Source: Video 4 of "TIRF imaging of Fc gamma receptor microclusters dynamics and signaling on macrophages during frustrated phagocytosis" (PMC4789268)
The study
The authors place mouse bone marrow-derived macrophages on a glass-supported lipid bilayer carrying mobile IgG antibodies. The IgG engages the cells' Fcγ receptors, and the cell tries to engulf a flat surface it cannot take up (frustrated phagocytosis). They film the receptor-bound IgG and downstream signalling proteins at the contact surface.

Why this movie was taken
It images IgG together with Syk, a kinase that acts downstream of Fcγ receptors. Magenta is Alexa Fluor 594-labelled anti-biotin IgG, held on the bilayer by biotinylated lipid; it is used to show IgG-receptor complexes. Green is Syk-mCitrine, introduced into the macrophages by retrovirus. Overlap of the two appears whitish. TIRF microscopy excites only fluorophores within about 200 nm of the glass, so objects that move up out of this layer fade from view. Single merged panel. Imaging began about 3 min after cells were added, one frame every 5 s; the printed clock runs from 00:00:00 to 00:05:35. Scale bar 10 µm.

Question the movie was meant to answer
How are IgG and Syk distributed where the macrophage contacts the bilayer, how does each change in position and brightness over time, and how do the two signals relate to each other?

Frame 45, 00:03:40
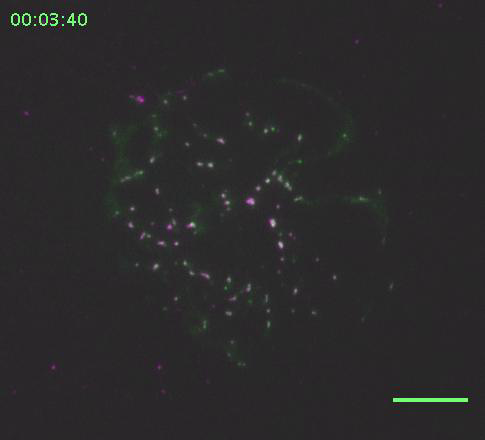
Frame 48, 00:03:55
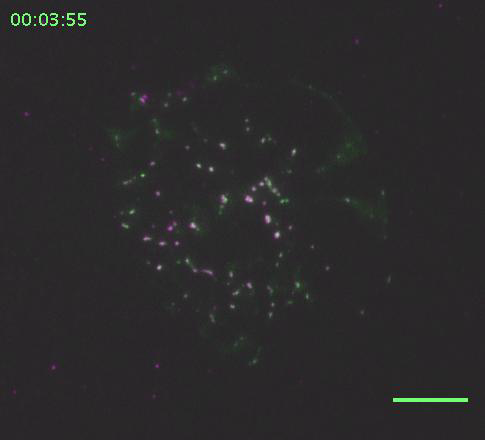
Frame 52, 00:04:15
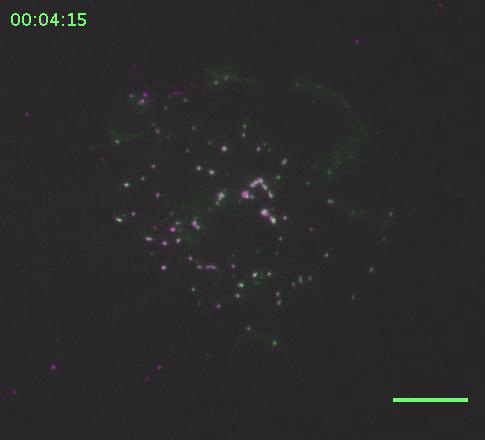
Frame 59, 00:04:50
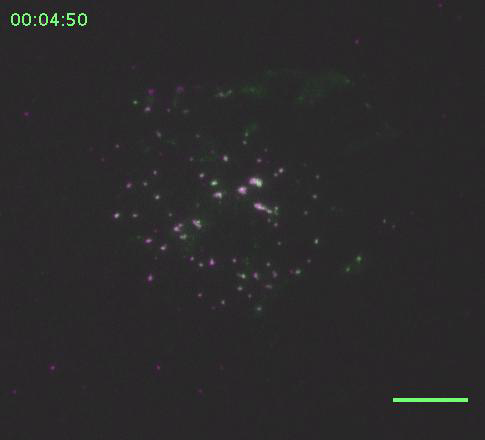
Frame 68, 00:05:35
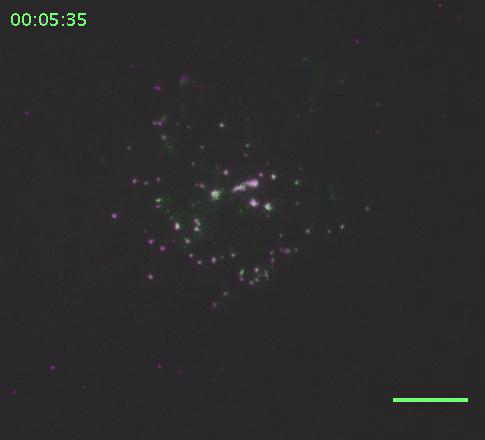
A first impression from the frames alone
Touching IgG-rich and Syk-rich clusters do not mix and later part along their composition boundary. Seen: the body has an IgG-rich inner part and a Syk-richer outer end for at least 40 s, then separates into an IgG-rich and a Syk-rich spot about 2 µm apart by 05:35. Nearby, another composite does lose its internal contrast, so both outcomes occur in one cell. Established: IgG on this bilayer is mobile. Inference: lateral mixing of complexes may be limited by crosslinking, by separate actin scaffolds or by unlike phospho-states, so clusters could behave as distinct signalling units even in contact.

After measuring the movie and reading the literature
Syk-rich clusters dock, then the composite splits
In one event in one cell, a long antibody-receptor cluster with a Syk-poor inner part and a Syk-richer outer end split near that boundary, but roughly 40-60% of the antibody signal in the outer piece had just arrived in small Syk-richer clusters, so the split alone does not show that touching clusters cannot mix.

This rests on one event in one cell, and the decisive tests, bleaching one half and super-resolution of the bridge, cannot be run on this movie.

Seen. Late in the movie a long IgG-receptor cluster has a Syk-poor inner part and a Syk-richer outer end, then breaks into objects 1.94 µm apart by 05:35. The contrast is not a colour artefact: no pixel there is saturated, the channels align to about 0.1 px, and it survives channel shifts and local background subtraction. Apart from frame 54, where the cut is unreliable, it is 0.21-0.55 in log ratio against noise of 0.15. The break lies within about one colour block of the ratio step.

The still frames hid how the body was built. At 04:05-04:10 it was two clusters with similar Syk/IgG; they fused by 04:20. The outer half then lost about 60% of its IgG signal while the inner part gained, in all nine segmentations tried. Small Syk-richer clusters merged into the outer tip, mainly at 05:05-05:15. They made up 53-59% of the outer IgG judged at frame 61, 37-50% at frame 62, and the outer ratio afterwards is close to what adding the parts predicts. Much of the Syk-rich piece was therefore a recent arrival.

Against my reading. Contrast of 0.21-0.46 existed before most docking. The inner ratio stayed at 0.71-0.81 after Syk-rich material joined, so Syk did not visibly spread. The additive budget shows origin and does not exclude a barrier. I also tested whether newcomers are Syk-rich because young: 34 of 53 long tracks lost Syk per IgG, 17 gained, the median change was small, and late correlations with track age were not significant. That cause is withdrawn to untested, although the paper shows Syk declining on one tracked cluster.

Context. Persistent contrast of this size occurs in 60 of 351 pairs among 27 other tracks. Two nearby composites lost contrast along the tested axis, one incompletely. Of 8 automatic splits, 3 had children differing this much.

Commitment: docking followed by breakage of a bridge, about 70%; a real barrier to mixing, about 15%; parts never truly joined, about 25% and compatible with docking. Cause and mechanism are untested. The nearest opened paper is the source, which reports central gathering and Syk oscillation but not this sequence. Interest is low.

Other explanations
1) Limited mixing by scaffold, crosslinking or phospho-state (about 15%). For: contrast over 40 s with a visible bridge; inner S/M unchanged beside Syk-rich material; break at the ratio step. Against: parents had similar S/M at f50-51; tip IgG fell about 60% as inner IgG rose (all nine segmentations); A and B lost the tested axis of contrast, B not fully. Needed and not possible: half-bleach exchange of IgG and Syk. Syk pattern reports local binding, not receptor mixing.
2) Parts only adjacent, never joined (about 25%, can coexist with docking). For: gaps under about 0.3 µm are invisible here. Against: neck at 0.54-0.98 of the smaller IgG peak for about 10 frames.
3) Registration, motion or chroma artefact (under 5%). Contrast survives 0.14 and 0.4 px shifts and local background.
4) Ordinary cluster-to-cluster variation (likely contributes). 27-34% of pair readings differ by at least 0.36, near or far (same clusters recounted over frames). By track, 60 of 351 pairs among 27 tracks (17%, pairs share tracks) kept one sign in at least 93% of frames with mean at least 0.36. Persistent contrast is therefore uncommon but not special to this pair.
5) Height in the TIRF field: would dim both channels together; not tested directly.

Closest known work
Nearest opened: PMC4789268, the source. Same: IgG clusters gather centrally and Syk per cluster oscillates and declines. Left as new: one measured sequence of fusion, docking and parting with unequal Syk loading.
PMC6336795 (opened, passages): separate TCR/ZAP70 and LAT domains inside T-cell microclusters; different proteins, sub-diffraction, no fusion of unlike clusters in the passages read.
PMC5379948 (opened, passages): FcγRI, FcγRII and SIRPα nanoclusters on macrophages, super-resolution; FcγRI and FcγRII segregated, then colocalised at 30 min; no Syk loading or live splitting in the passages read.
PMC4276840 (opened, passages): platelet CLEC-2/podoplanin clusters coalesce centrally on bilayers; no composition contrast or splitting in the passages read.
PMC6591008 (not opened, abstract opening only): BCR microclusters coalesce, Arp2/3 dependent.
Yokosuka 2005 and Varma 2006: titles in a reference list only, leads.

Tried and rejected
Age as the cause of newcomers' high Syk: tested by track age, early-late change and local background; weak, and absent in the late frames that matter. Radial gradient absent from frame 52. Cluster-mass relation with global background loses significance at f64 and f68 with local background. Artefacts (saturation, repeated frames, channel shift) excluded. Frame 54 cut unreliable. Video 5 split count threshold-dependent. Ten searches (titles and abstracts) found no report of Fcγ receptor clusters parting by composition.

